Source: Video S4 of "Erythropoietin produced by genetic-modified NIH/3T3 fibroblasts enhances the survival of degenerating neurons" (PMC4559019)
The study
The authors made an NIH/3T3 fibroblast line that overexpresses mouse erythropoietin (EPO) and tested its conditioned medium on PC12-INT-EGFP cells. This PC12 line overexpresses α-internexin, a neuronal intermediate filament protein, fused to EGFP, and is used as a cell model of neurodegeneration.

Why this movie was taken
It is the positive-control condition in a set of five time-lapses (3T3, 3T3-EGFP and EPO-3T3-EGFP conditioned media, recombinant EPO, vehicle). Cells had 6 days of nerve growth factor (100 ng/mL) to induce neuronal differentiation, then received 10 IU/mL recombinant human EPO. Single panel: bright field (grey) merged with green fluorescence, which reports the α-internexin-EGFP fusion protein. The paper states one image every 20 min for 48 h after supplementation, played at 10 images/s; the file has 170 frames, more than this predicts, so the exact time per frame is uncertain. No clock or scale bar is visible in the two frames supplied, and no scale is stated.

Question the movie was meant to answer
During recombinant EPO treatment, what happens to the cells' morphology and to the distribution of green α-internexin-EGFP within them over time?

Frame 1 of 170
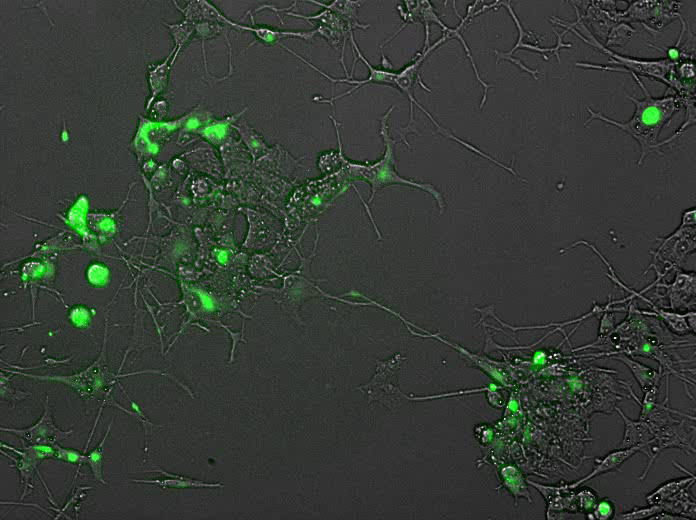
PC12 cells come from a rat adrenal chromaffin tumour; nerve growth factor, acting through TrkA, makes most of them leave the cell cycle and grow neurites built on microtubules and intermediate filaments. α-Internexin normally co-assembles with the neurofilament proteins, is made in the soma and is carried slowly into neurites. In earlier work on this overexpressing line, neurite growth was enhanced early, but massive filament accumulation, swollen mitochondria, degenerating neurites and caspase-3 activation followed later (PMC3428284). The experiment asks whether recombinant EPO, which in other neurons activates survival pathways such as JAK2/STAT5 and PI3K/Akt, alters that course.

At the start, the culture is clearly differentiated: cells sit in clusters and extend branched neurites, one of which links two distant clusters. The α-internexin-EGFP is very uneven. Many cells carry little, while others hold it in dense masses filling much of the soma, and most thin neurites are faint, apart from a few bright swellings along them. This fits accumulation outpacing export, though expression probably also varies between cells. Left of the large cluster, two intensely fluorescent cells are round and lack neurites, one with a small bleb-like bud. They may be rounded for mitosis, dying or merely detached; a single frame cannot say, so it gives no measure of damage before treatment.

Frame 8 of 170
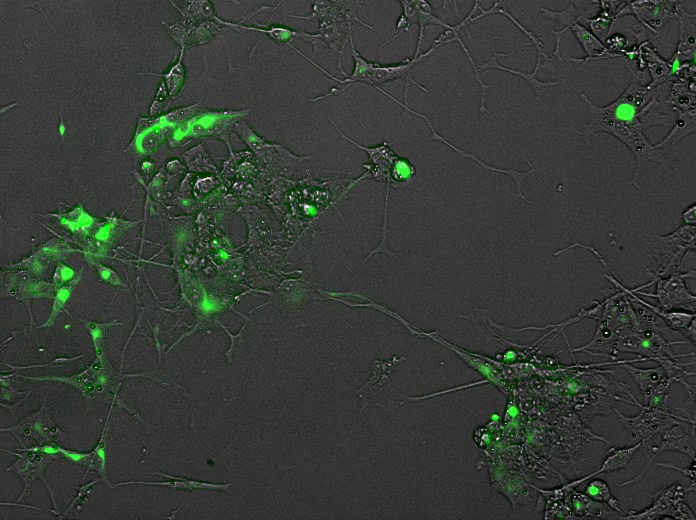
Some of these NGF-treated cells are still cycling. The two bright round cells left of the large cluster pinch into dumbbells almost at once, and by the current frame their daughters have flattened and put out short processes: both were in mitosis. Each daughter carries a compact α-internexin-EGFP mass, so cytokinesis partitions the protein rather than clearing it. Intermediate filaments generally reorganise through phosphorylation in mitosis, though that is not tested here. A weakly fluorescent cell inside the large cluster also rounds, becomes two-lobed and flattens, probably another division.

Nearby rounded cells also spread, and their signal separates into dense masses and fainter cytoplasm. Along the cluster's upper edge, the accumulations stretch and merge into curved bands as the cells elongate.

In contrast, the branched cell at the cluster's right margin abruptly withdraws its broad processes and becomes a bright, round body that does not re-spread, beside a granular, weakly fluorescent neighbour. Compaction probably concentrates existing fusion protein; early degeneration is possible. None of this can yet be attributed to EPO.

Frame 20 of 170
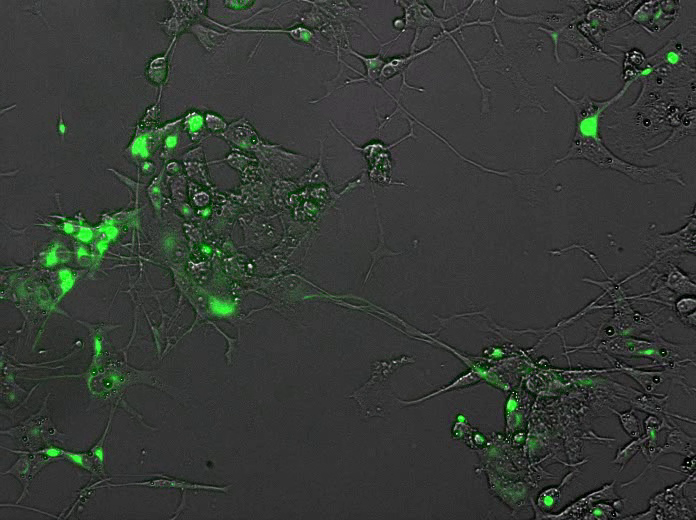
A loaded cell at the large cluster's right margin has probably died. Its compact, bright body loses essentially all its α-internexin-EGFP between the first two frames of the interval, too fast for ordinary protein turnover. Membrane rupture with protein loss, or detachment of a round body, would both explain this. The granular body that remains was already beside it, so much of it is probably a neighbouring cell; it shrinks and rounds without re-spreading. A second granular cell nearer the cluster also loses its bright mass soon after.

Elsewhere, α-internexin-EGFP follows cell shape. Along the upper edge, elongated cells keep the protein in bands, in one case around a dark, probable nucleus, until late in the interval, when they abruptly contract and it gathers into compact masses. Cells to the left draw together and mostly hold dense accumulations. One sends signal into a tapering process, which then thins and dims.

The heavily loaded cell at upper right moves its soma and becomes polarised with long processes, so accumulation does not by itself prevent motility. The long neurite bridge persists.

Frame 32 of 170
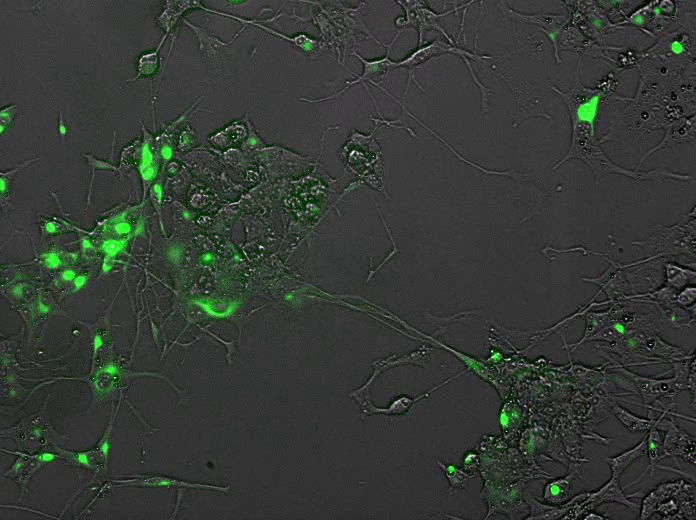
The clearest new event is a sudden loss of α-internexin-EGFP. A heavily loaded cell on the large cluster's upper edge becomes lumpy and enlarges somewhat, then between neighbouring frames loses most of its signal, leaving a faint granular round body in place. Swelling followed by loss in place makes lysis more likely than detachment. The granular body at the right margin now broadens again around a rounded structure, so it contains living material; one thin process below it has become an isolated fragment.

Surviving cells keep remodelling their accumulations. On the large cluster's lower edge, a compact mass spreads into a diffuse cap, then thins into a crescent, so it is deformable rather than a rigid inclusion. At upper right, the loaded cell moves its soma up one process and retracts it; signal from the process joins the soma mass, probably through contraction rather than transport.

Beside the lower-right cluster, a spindle-shaped cell moves its soma steadily away while trailing a thin tether. Neither loss nor motility can yet be attributed to EPO.

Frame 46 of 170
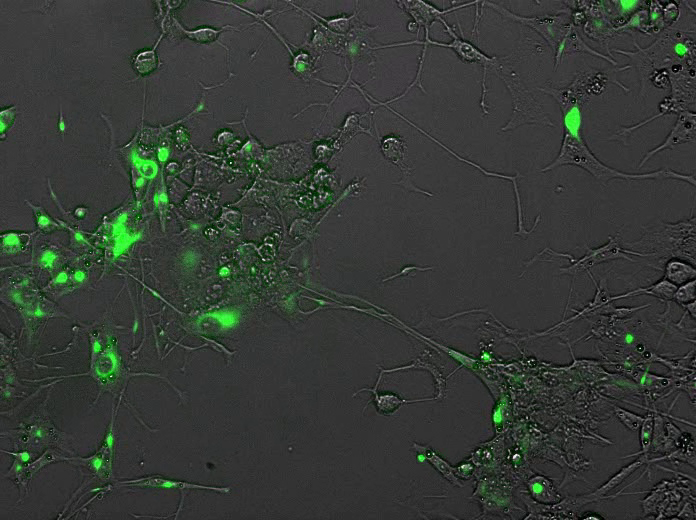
The surviving cells mainly reshape their α-internexin-EGFP rather than lose it. In the upper-left cell of the large cluster, the elongated bands curl into a collar around a dark, probable nucleus. On the lower edge, the crescent briefly encloses a similar dark space, broadens into a diffuse bar, then gathers as a cap to one side of it. This suggests a deformable perinuclear load, probably shaped by cell tension and nuclear movement. To the left, loaded cells draw together until their signals merge, so brightening there need not mean new synthesis.

The granular material at the right margin elongates, and a round body leaves it, trailing a process, so at least one living, motile cell is present there. The isolated fragment also shortens, moves and re-extends, so it retains motility.

Below the left group, a small fluorescent swelling slides along a thin process toward a cell whose signal rings its nucleus. It could be a moving varicosity or a small cell body; cargo transport is unproven.

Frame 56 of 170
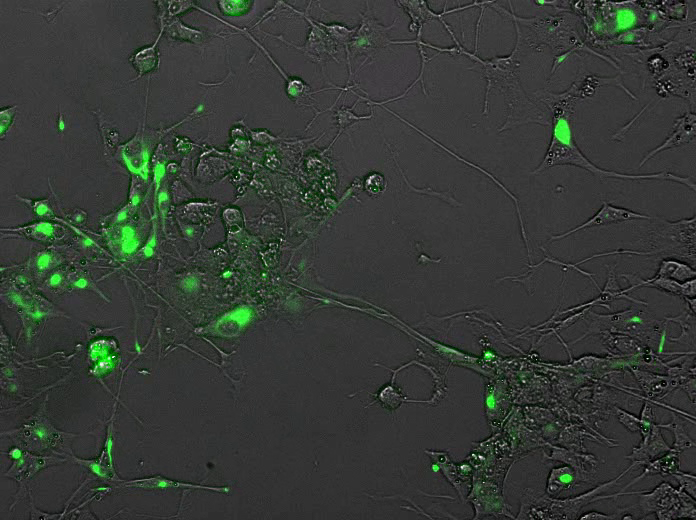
The main event is the abrupt rounding of a loaded cell below the left group. Its α-internexin-EGFP ring encircles a dark, probable nucleus until the last frames; the cell then withdraws its broad processes and becomes a smooth sphere, with its signal spread through it and the dark centre lost. One frame later it is lumpy, blebbed and notched, with two bright clumps. The smooth sphere and two-lobed form favour mitosis, like the dividing cells at the start; apoptotic blebbing is possible, and no death or DNA marker separates them yet. Retained signal argues against lysis. A small fluorescent body lies against this cell before it rounds.

Elsewhere the load remains deformable. The upper-left cell's collar opens into a cradle beneath an enlarging dark space, and the merged signals to its lower left separate into a rounder mass and a droplet-shaped one, which indicates overlapping or touching cells rather than pooled protein.

The round body at the right margin moves back to the cluster's edge. The isolated fragment contracts to a small body, then puts out a short process again. Neither rounding nor movement can be assigned to EPO.

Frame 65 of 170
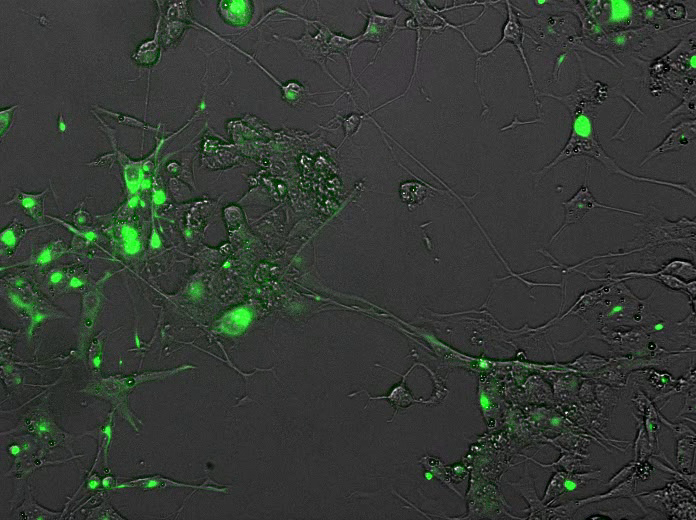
The rounded cell below the left group completes division. It promptly pinches into two bodies, which separate and flatten, and each daughter then extends long processes, one upward toward the left group and one sideways. At the stated 20 min per frame, rounding to two bodies takes roughly 40–60 min, a plausible length for mitosis. The daughters' α-internexin-EGFP is much fainter and more diffuse than the parent's ring or clumps. The compact bright mass that ends up between them is not inherited: it is the small fluorescent body already lying against the parent, now a separate spindle. Spreading the same protein through two flat cells would explain much of the dimming; filament disassembly in mitosis may contribute, while degradation is unproven. A loaded cell can therefore divide and redistribute its protein.

At the upper-left cell, the cradle gives way late to several separate masses as processes extend upward, although overlapping neighbours could contribute. The round body at the right margin moves away from the cluster again. Without the vehicle comparison, neither division nor redistribution can be assigned to EPO.

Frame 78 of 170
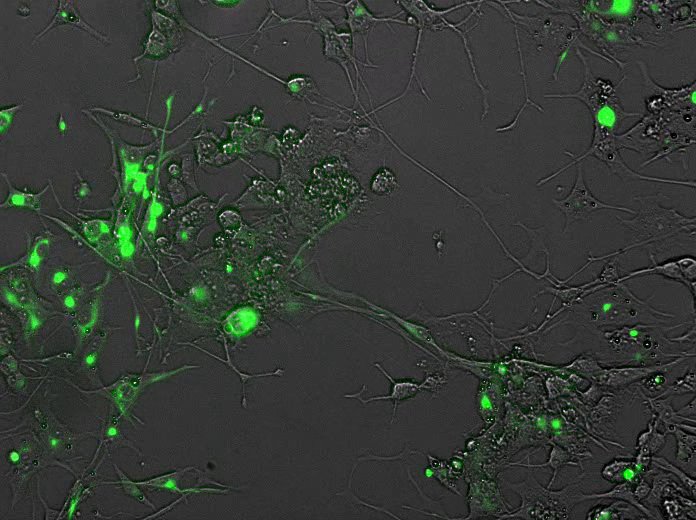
The two daughters of the recent division are gathering their α-internexin-EGFP again. The upper daughter's diffuse signal condenses gradually into a curved band, while the lower daughter's concentrates around a dark, probable nucleus. Filament reassembly after mitosis and cell contraction could both do this; new synthesis is possible. The dilution seen at division is therefore not lasting clearance.

Beside the left group, a spindle-shaped cell broadens and its compact signal opens into a partial ring. The lower-edge cell of the large cluster rounds up, and its load now surrounds dark compartments, which could be nucleus or vacuoles. Through the interval, a bright process grows steadily upward past the upper-left cell from the column of loaded cells beside it, so some fusion protein enters processes.

Granular cells on the cluster's upper edge become more rounded and lumpy, perhaps stressed or degenerating. A loaded cell at the far left is cut off by the edge of the view and then gone, trailing its rear process, so it moved out rather than lysed. The mobile round body returns to the cluster.

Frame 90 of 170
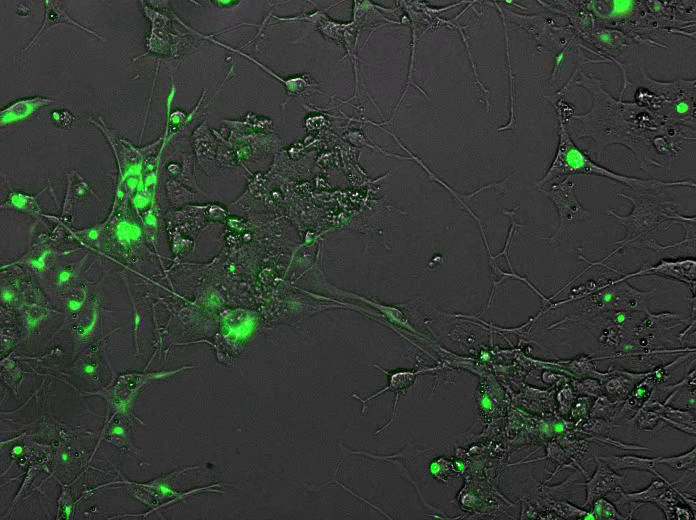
Cell shape still governs where α-internexin-EGFP sits. In the left group, the recent partial ring collapses into a compact mass, and two masses at the group's base come together as one lobed deposit, while those above separate around dark spaces. Contraction and overlap could explain this without new synthesis. The large cluster's lower-edge cell loses its rounded outline and gathers its load to one side without dividing, while small round compartments appear beside its probable nucleus; the branched process beneath it withdraws late.

At upper right, the loaded cell moves its soma down early, then pauses with long processes intact, so it remains motile. The far-left cell with a dark, probable nucleus inside its signal, until now half out of view, moves further in.

Above the left group, a pale elongated cell abruptly rounds, reaches the small fluorescent body that has sat there since the start, and pulls it a short way along its own edge. This is contact and traction; uptake is not shown. Separately, a second round cell carrying its own compact bright mass enters from above and travels quickly toward the group. Neither pattern shows net clearance, or an EPO effect.

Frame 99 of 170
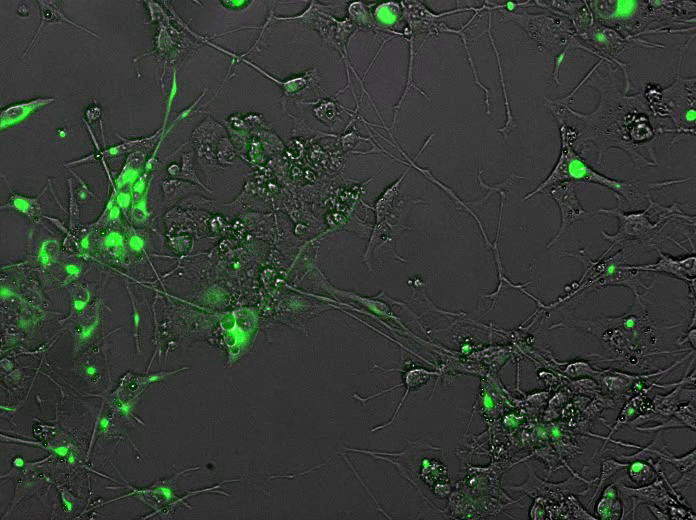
Motile cells, rather than protein release, explain the new positions of α-internexin-EGFP above the left group. The pale round cell parts from the lone fluorescent body early on, and that body, which long predates the contact, stays behind with little loss of signal. So neither uptake nor extrusion is needed. The pale cell, itself without a bright mass, settles nearby and trails a straight process toward the group.

The second round cell keeps its compact mass beside a dark vesicle-like spot while it crosses the top of the group, rounds and finally stretches out. Shared movement through these shape changes places the mass inside the cell, most simply as its own aggregate.

The group's basal lobed deposit resolves into two round masses, so the earlier joining was contact or overlap. On the large cluster's lower edge, the load tapers outward and now outlines several round compartments, too many for one nucleus; vacuolation or ingested bodies are likely. At the edge of the lower-right cluster, a bright round body becomes lumpy and dimmer, possibly degenerating.

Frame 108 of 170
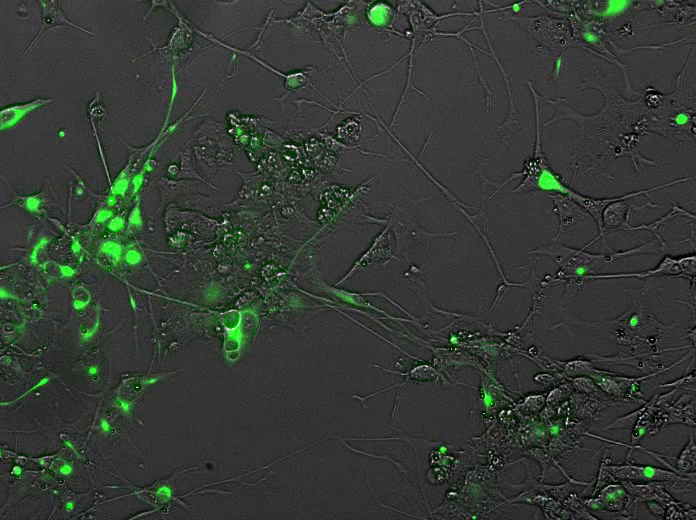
Fluid or ingested material seems to be taking over the loaded cell at the large cluster's lower edge. Its round compartments enlarge and stack up while α-internexin-EGFP is squeezed between and around them and the cell narrows; a separate pale area with small dark dots is probably the nucleus. This supports swelling vacuoles or ingested bodies; displaced protein need not be lost protein.

The motile cell with its own compact mass, above the left group, stays active. It moves up beside the bright process, returns as a round cell with the mass still inside its outline, then merges visually with the group's edge. That continued shared movement fits an intracellular aggregate carried by its own cell. The pale round cell nearby stays put on its straight process.

At upper right, the loaded cell quickly extends a long upward process, then shifts its soma sideways. Its round mass becomes a wedge tapering into the opposite process, probably shaped by tension. Masses in the left group also separate without clear overall loss. Accumulation and motility still coexist, and an EPO effect remains unproven.

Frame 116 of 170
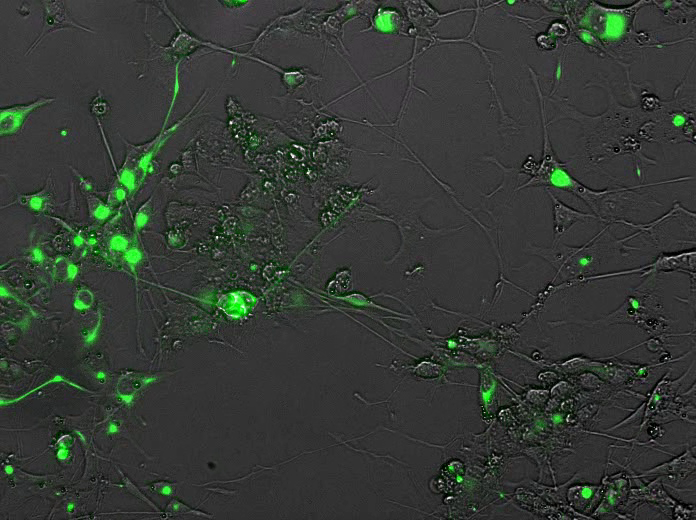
The compartment-filled cell on the large cluster's lower edge abruptly fails to hold its shape. Its compartments change little for most of the interval, then the cell collapses between neighbouring frames into a compact, lumpy, refractile body. α-Internexin-EGFP is retained and packed into bright clumps, which argues against immediate lysis. Death after vacuolation is possible, but an earlier abrupt rounding proved mitotic, so its fate must stay open until daughters or fragments appear.

Elsewhere, cells are still dividing. Near the lower edge of the view, a cell with an arc of signal rounds, then splits into two bodies, one with most of the bright mass and one faint: a clearly unequal inheritance of the accumulation. At lower left, another loaded cell rounds up and becomes two-lobed, its lower lobe brighter, so division is likely. At upper right, a non-fluorescent cell rounds into a sphere and becomes a pair, consistent with cycling despite NGF.

Also at lower left, a fluorescent swelling on a process moves forward and extends a bright leading process. It could be a small motile cell, or part of a larger cell outside the view. None of this establishes EPO protection.

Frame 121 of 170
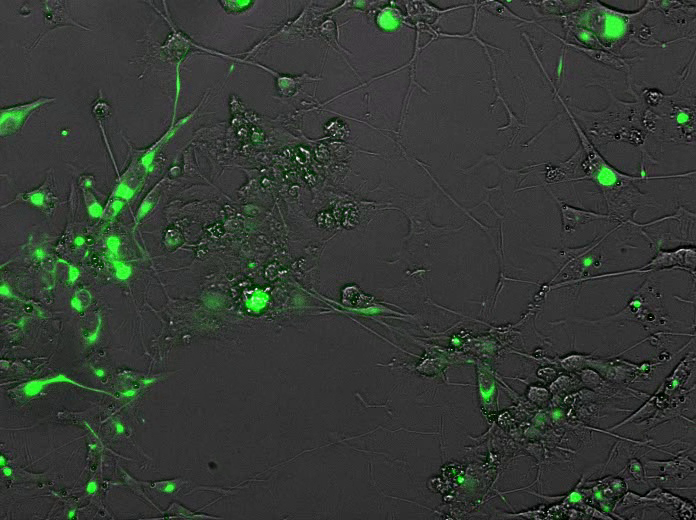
The compartment-filled cell on the large cluster's lower edge now looks more likely to have died than divided. Its long process toward the left group retracts as a beaded bright strand, then is gone; the soma settles into a lumpy α-internexin-EGFP mass ringed by granules, and no daughters appear. The retained protein suggests apoptosis-like collapse rather than immediate lysis, but without a death marker that stays provisional. On the nearby bridge, an elongated granular cell rounds up, perhaps stressed.

At lower left, the two-lobed cell separates: the lower lobe moves off with nearly all the bright protein, leaving a dim granular partner. This supports very unequal division, though extrusion or touching cells parting remain possible.

Also at lower left, a large loaded soma enters behind the sliding swelling, joined to it by a bright strand, so the swelling belongs to its leading process. At upper right, the loaded soma slides toward its side process, stretching the one behind it. Motility and probable death thus coexist under EPO.

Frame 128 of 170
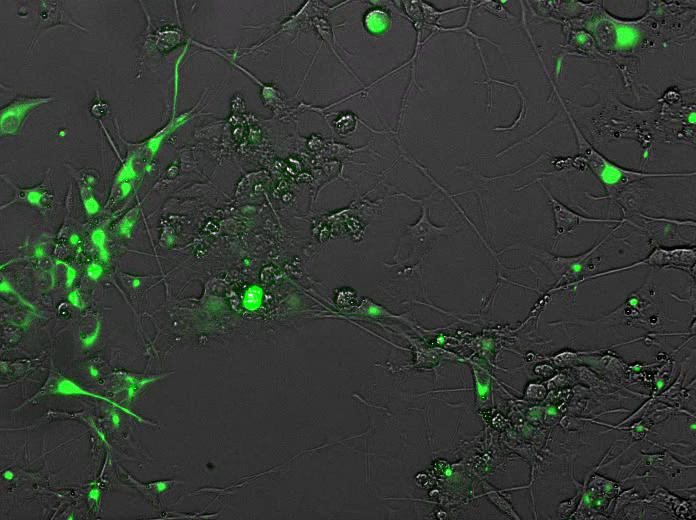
The left group releases a small α-internexin-EGFP body. It first appears beside the group's basal mass, then moves steadily away toward the large cluster, ending alone with fine processes around it. A small motile cell fits better than an extruded clump, though overlapping neurites could supply the apparent processes. The basal signal meanwhile resolves into an upper lobe and a separate round mass, so it probably came from several touching cells.

At lower left, the loaded soma advances into its leading process, which straightens as its tip moves forward. This resembles soma translocation in other migrating neurons, so the dense load still moves with the cell. A non-fluorescent round cell also travels up to the ring-bearing cell, whose dark compartment shrinks as its signal closes into a wedge.

On the large cluster's lower edge, the collapsed cell holds an almost constant size and does not divide. It keeps its protein, which further supports death without early lysis, but does not establish an EPO effect.

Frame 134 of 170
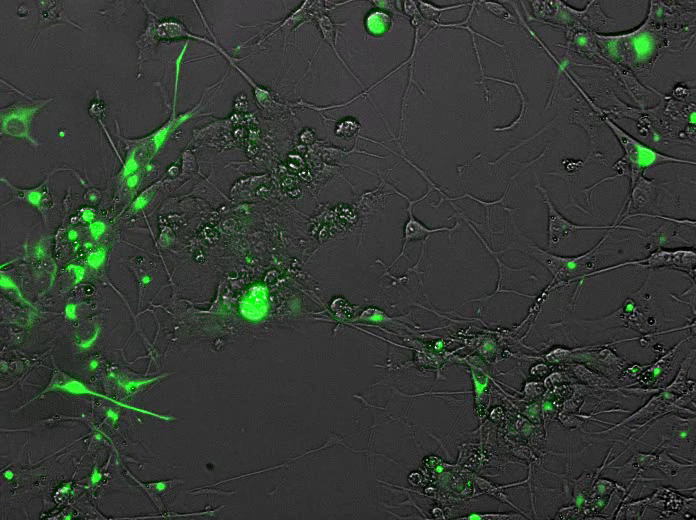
The collapsed cell on the large cluster's lower edge starts to swell. Its lumpy α-internexin-EGFP mass holds its size briefly, then roughly doubles in area within about three frames, near threefold in volume if spherical, forming a smooth, rounded lower part with a granular top. Its collapse was therefore not its end state. Secondary necrosis, with water entering as ion control fails, would fit, and the retained protein suggests that the contents are still confined. Flattening or late recovery remains possible.

Above the left group, a loaded cell moves down and then abruptly contracts into a compact, lumpy mass against the group, leaving a dim round body on a thin process. This may be division, degeneration or separation of two touching cells.

Loaded cells remain motile: the upper-right soma keeps moving along its side process and leaves granular debris behind, while the lower-left leading process lengthens. Near the left group's base, the wedge compacts further into a block and does not reopen. At far left, a different cell keeps its ring around a probable nucleus and extends a tapering process. An EPO effect remains unproven.

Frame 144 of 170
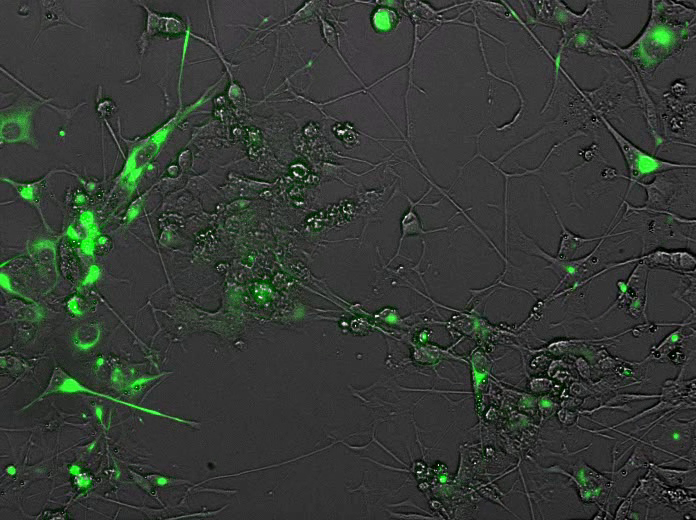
The swollen cell on the large cluster's lower edge ruptures. It loses most of its α-internexin-EGFP almost at once early in the interval, leaving granular debris, a small residual focus and a faint surrounding haze that then change little. Swelling followed by sudden loss strongly supports membrane failure, probably secondary necrosis, and makes recovery unlikely. The protein was released or dispersed, so this dimming is not clearance by a living cell.

The small body released by the left group is indeed a motile cell. It stretches into a spindle with a dark, granular soma and a compact load at one end, then returns to the group and rounds up at its edge. The group's masses crowd into a lobed chain, probably by contact.

At lower left, the leading process keeps extending while the loaded soma stalls, so the two move separately. The far upper-right cell spreads its compact load into a broader, probably perinuclear distribution. Death and active remodelling still coexist under EPO; protection remains untested without the vehicle.

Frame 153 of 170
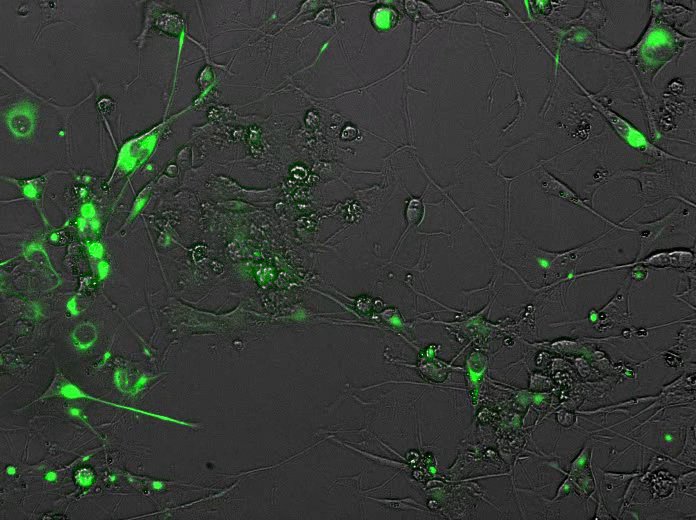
Loaded cells keep contracting and repositioning, while the thin neurite network around them declines. Fine branches above the bridge between the clusters become fainter and broken into short pieces, which suggests retraction or fragmentation, though a focus shift could exaggerate it.

The upper-right cell keeps its triangular soma for most of the interval, then abruptly becomes a spindle further back along its upper process; its α-internexin-EGFP now sits to one side of a probable nucleus. At far left, a spread cell withdraws to a round ring around its nucleus. The upper-left cell's bands thicken into a compact soma late on, probably through contraction rather than synthesis.

At the left group's base, a bright crescent parts from a granular round body and becomes a separate cap, consistent with touching cells separating or shedding. The ruptured cell's residue shrinks and shows no recovery. At lower left, soma and leading process now both stall. Without the vehicle, EPO's contribution remains unresolved.

